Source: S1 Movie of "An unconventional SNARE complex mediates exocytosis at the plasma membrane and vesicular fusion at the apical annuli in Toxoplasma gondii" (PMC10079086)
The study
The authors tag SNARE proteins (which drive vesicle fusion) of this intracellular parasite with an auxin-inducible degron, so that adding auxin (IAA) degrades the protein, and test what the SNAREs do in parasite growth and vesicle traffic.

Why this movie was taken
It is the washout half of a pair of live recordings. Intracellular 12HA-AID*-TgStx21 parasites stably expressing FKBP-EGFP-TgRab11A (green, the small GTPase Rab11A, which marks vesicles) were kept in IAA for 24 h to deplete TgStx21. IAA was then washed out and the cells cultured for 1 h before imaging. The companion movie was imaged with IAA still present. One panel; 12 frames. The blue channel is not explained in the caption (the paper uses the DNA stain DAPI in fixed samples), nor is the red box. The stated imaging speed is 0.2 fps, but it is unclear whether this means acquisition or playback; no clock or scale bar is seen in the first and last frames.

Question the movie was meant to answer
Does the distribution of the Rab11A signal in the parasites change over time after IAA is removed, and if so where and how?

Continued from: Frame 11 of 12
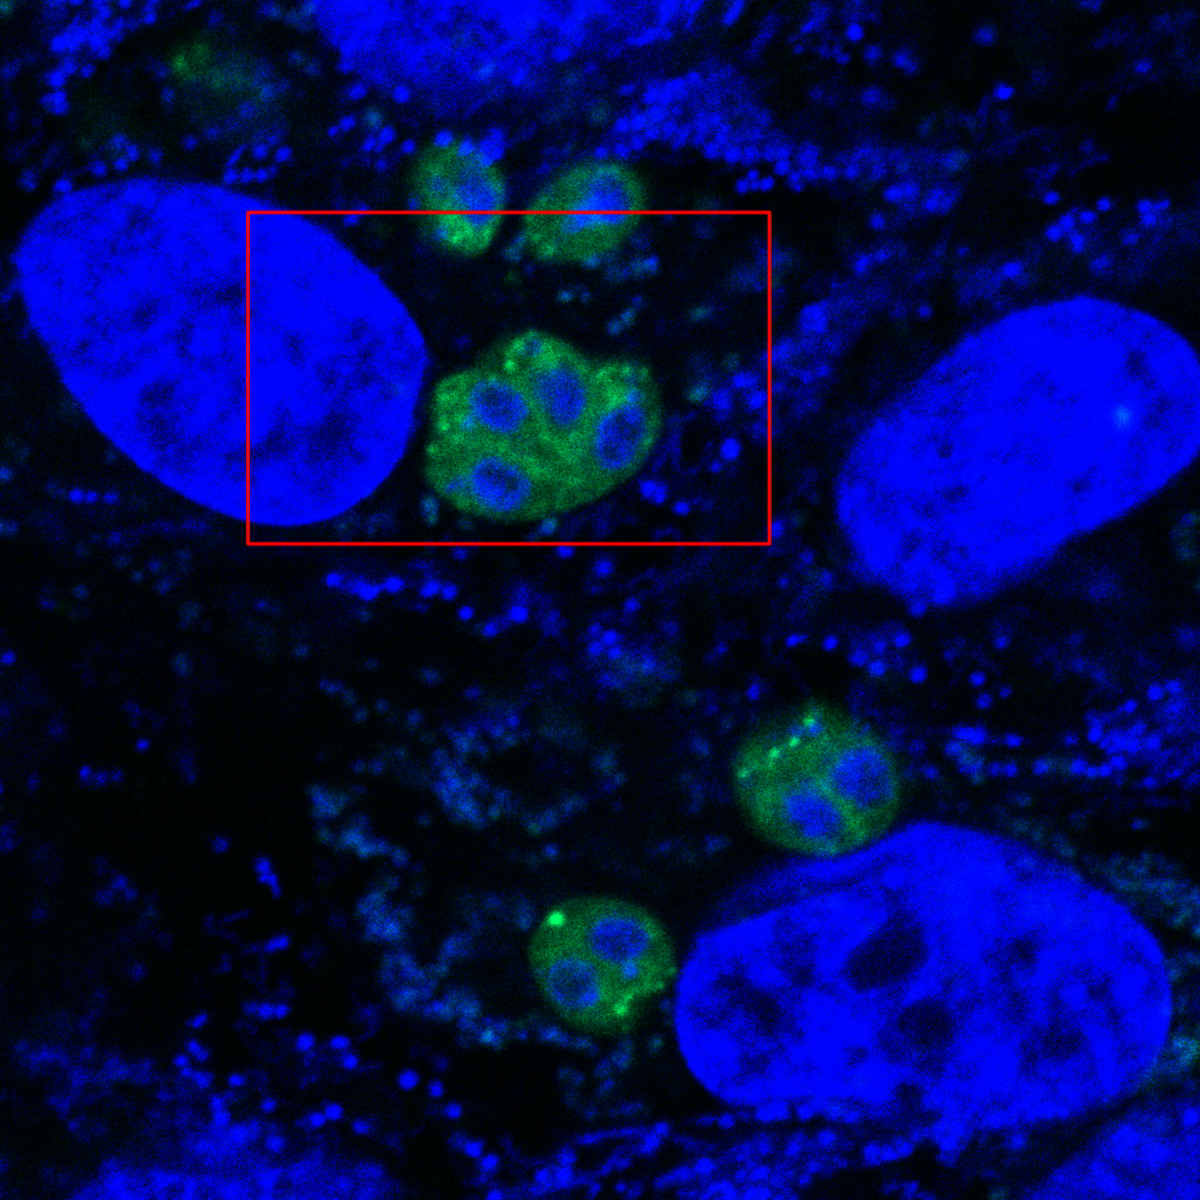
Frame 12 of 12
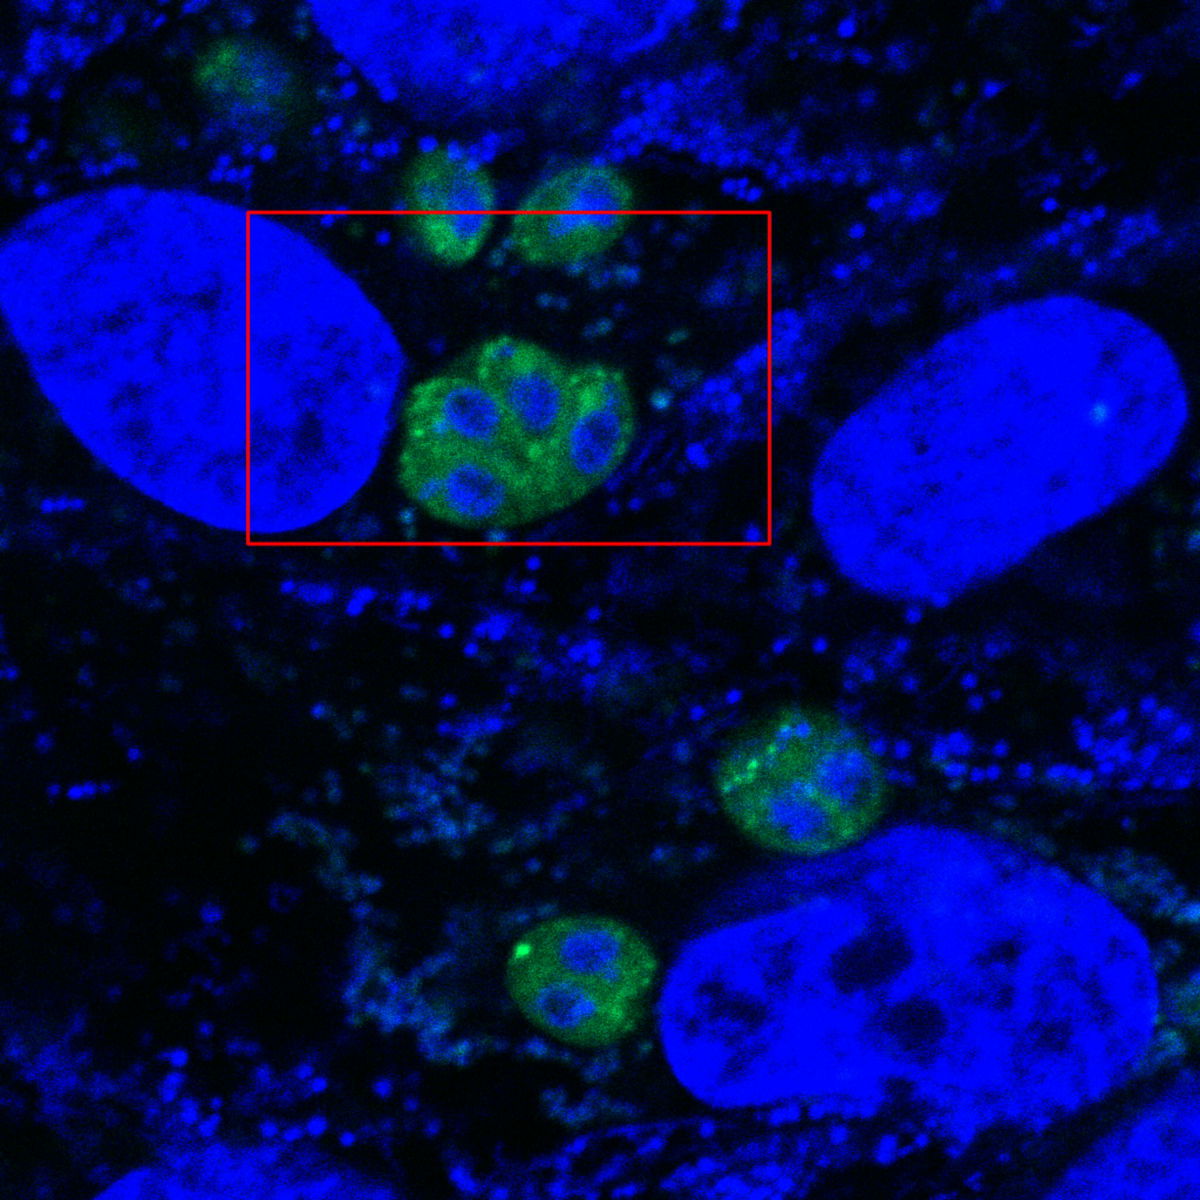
The parasites keep Rab11A mostly in the cytoplasm, so the dispersal seen in frames 10 and 11 lasts to the end of the movie. The rosette holds an even signal around four nuclei, with only faint granules and a small bead or two on the side facing the host nucleus. Below it, the parasite pair beside the other host nucleus keeps its line of small beads. In the neighbouring vacuole, the weaker group has blurred into the cytoplasm while the compact spot opposite persists, so one compartment resists clearance. Parasites and host nuclei have shifted together, which is mostly drift rather than parasite movement.

Over the movie, the share of Rab11A in bright compartments fell from about 26–44% to 3–6% in every vacuole followed, while most of the total signal stayed. In the companion movie with IAA present, the two main rosettes still hold about a third in such compartments at the end, with host nuclei equally stained. Bleaching or dye loading alone therefore does not explain the dispersal, and recovery of TgStx21 is a reasonable reading. However, neither TgStx21 nor fusion is visible, and the sudden nuclear dye uptake that accompanied dispersal here has no match in those rosettes, so parasite damage remains possible.

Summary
Rab11A is a small GTPase that cycles between vesicle membranes and cytosol. SNAREs help those vesicles fuse. In frame 1, after 24 h of TgStx21 depletion and 1 h of washout, all vacuoles hold Rab11A in bright puncta and clumps at parasite edges and ends. Each then switches to a mainly cytoplasmic pattern at its own time: the upper pair in frames 3–4, the boxed rosette from frame 9, and the two lower vacuoles from frame 10. Before switching, clumps give way to beads, but surface rows persist while the parasites shift and turn, suggesting tethered vesicles. Most of the total signal is kept, so Rab11A is redistributed rather than lost. In each vacuole the parasite nuclei take up the second signal abruptly as Rab11A disperses. The rosette keeps four nuclei and shows no division after these become clear in frame 9.

Returning TgStx21 may let held-up vesicles fuse and release Rab11A, but neither step is visible. Real times are unknown: there is no clock, and host rearrangements make five-second intervals unlikely.

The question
Yes, the distribution changes: Rab11A goes from puncta and clumps at parasite edges, ends and contacts to a mainly cytoplasmic pool. Bright compartments hold about 26–44% of it in frame 1 and 3–6% in frame 12. Frames 2–4 show the switch in the upper pair, and frames 8–11 in the rosette and lower vacuoles, which still keep a bead row and one bright spot at the end.

In the companion movie with IAA, the two main rosettes decline only slowly, from about 39–50% to about a third, and stay clearly punctate. One parasite there does lose most of its cap, so some dispersal occurs without washout. The contrast supports recovery of TgStx21 as the cause but does not prove it: there is one movie per condition, with few vacuoles and single sections, and the nuclear dye jump points to a possible change in parasite health.

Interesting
1. Dispersal is tied to sudden dye uptake by parasite nuclei, vacuole by vacuole, while host nuclei brighten smoothly. In the companion, parasite nuclei in the main rosettes brighten gradually and puncta persist, so dye in the nucleus alone does not disperse Rab11A. I am confident of the association, not of which comes first. Test with z-stacks, a viability reporter, dye-free controls and lower light, alongside a TgStx21 level readout.

2. The sisters within each lower vacuole and the rosette switch together, but different vacuoles switch at different times. Sisters are known to share cytoplasm through their connections [PMC5375643], so a shared trigger is plausible. Confidence is moderate with so few vacuoles. Test by imaging many vacuoles and cutting the connections by photoablation or actin depletion.

3. The lower vacuole away from the host nucleus turns in one direction through about 135 degrees from frame 6 to frame 12, carrying its bright spot with it. The spot can be followed through the turn and outlasts its neighbours, so it is probably one stable compartment or an aggregate that cannot release Rab11A. Its identity is unknown. Test with polarity and organelle markers, photobleaching recovery and electron microscopy.

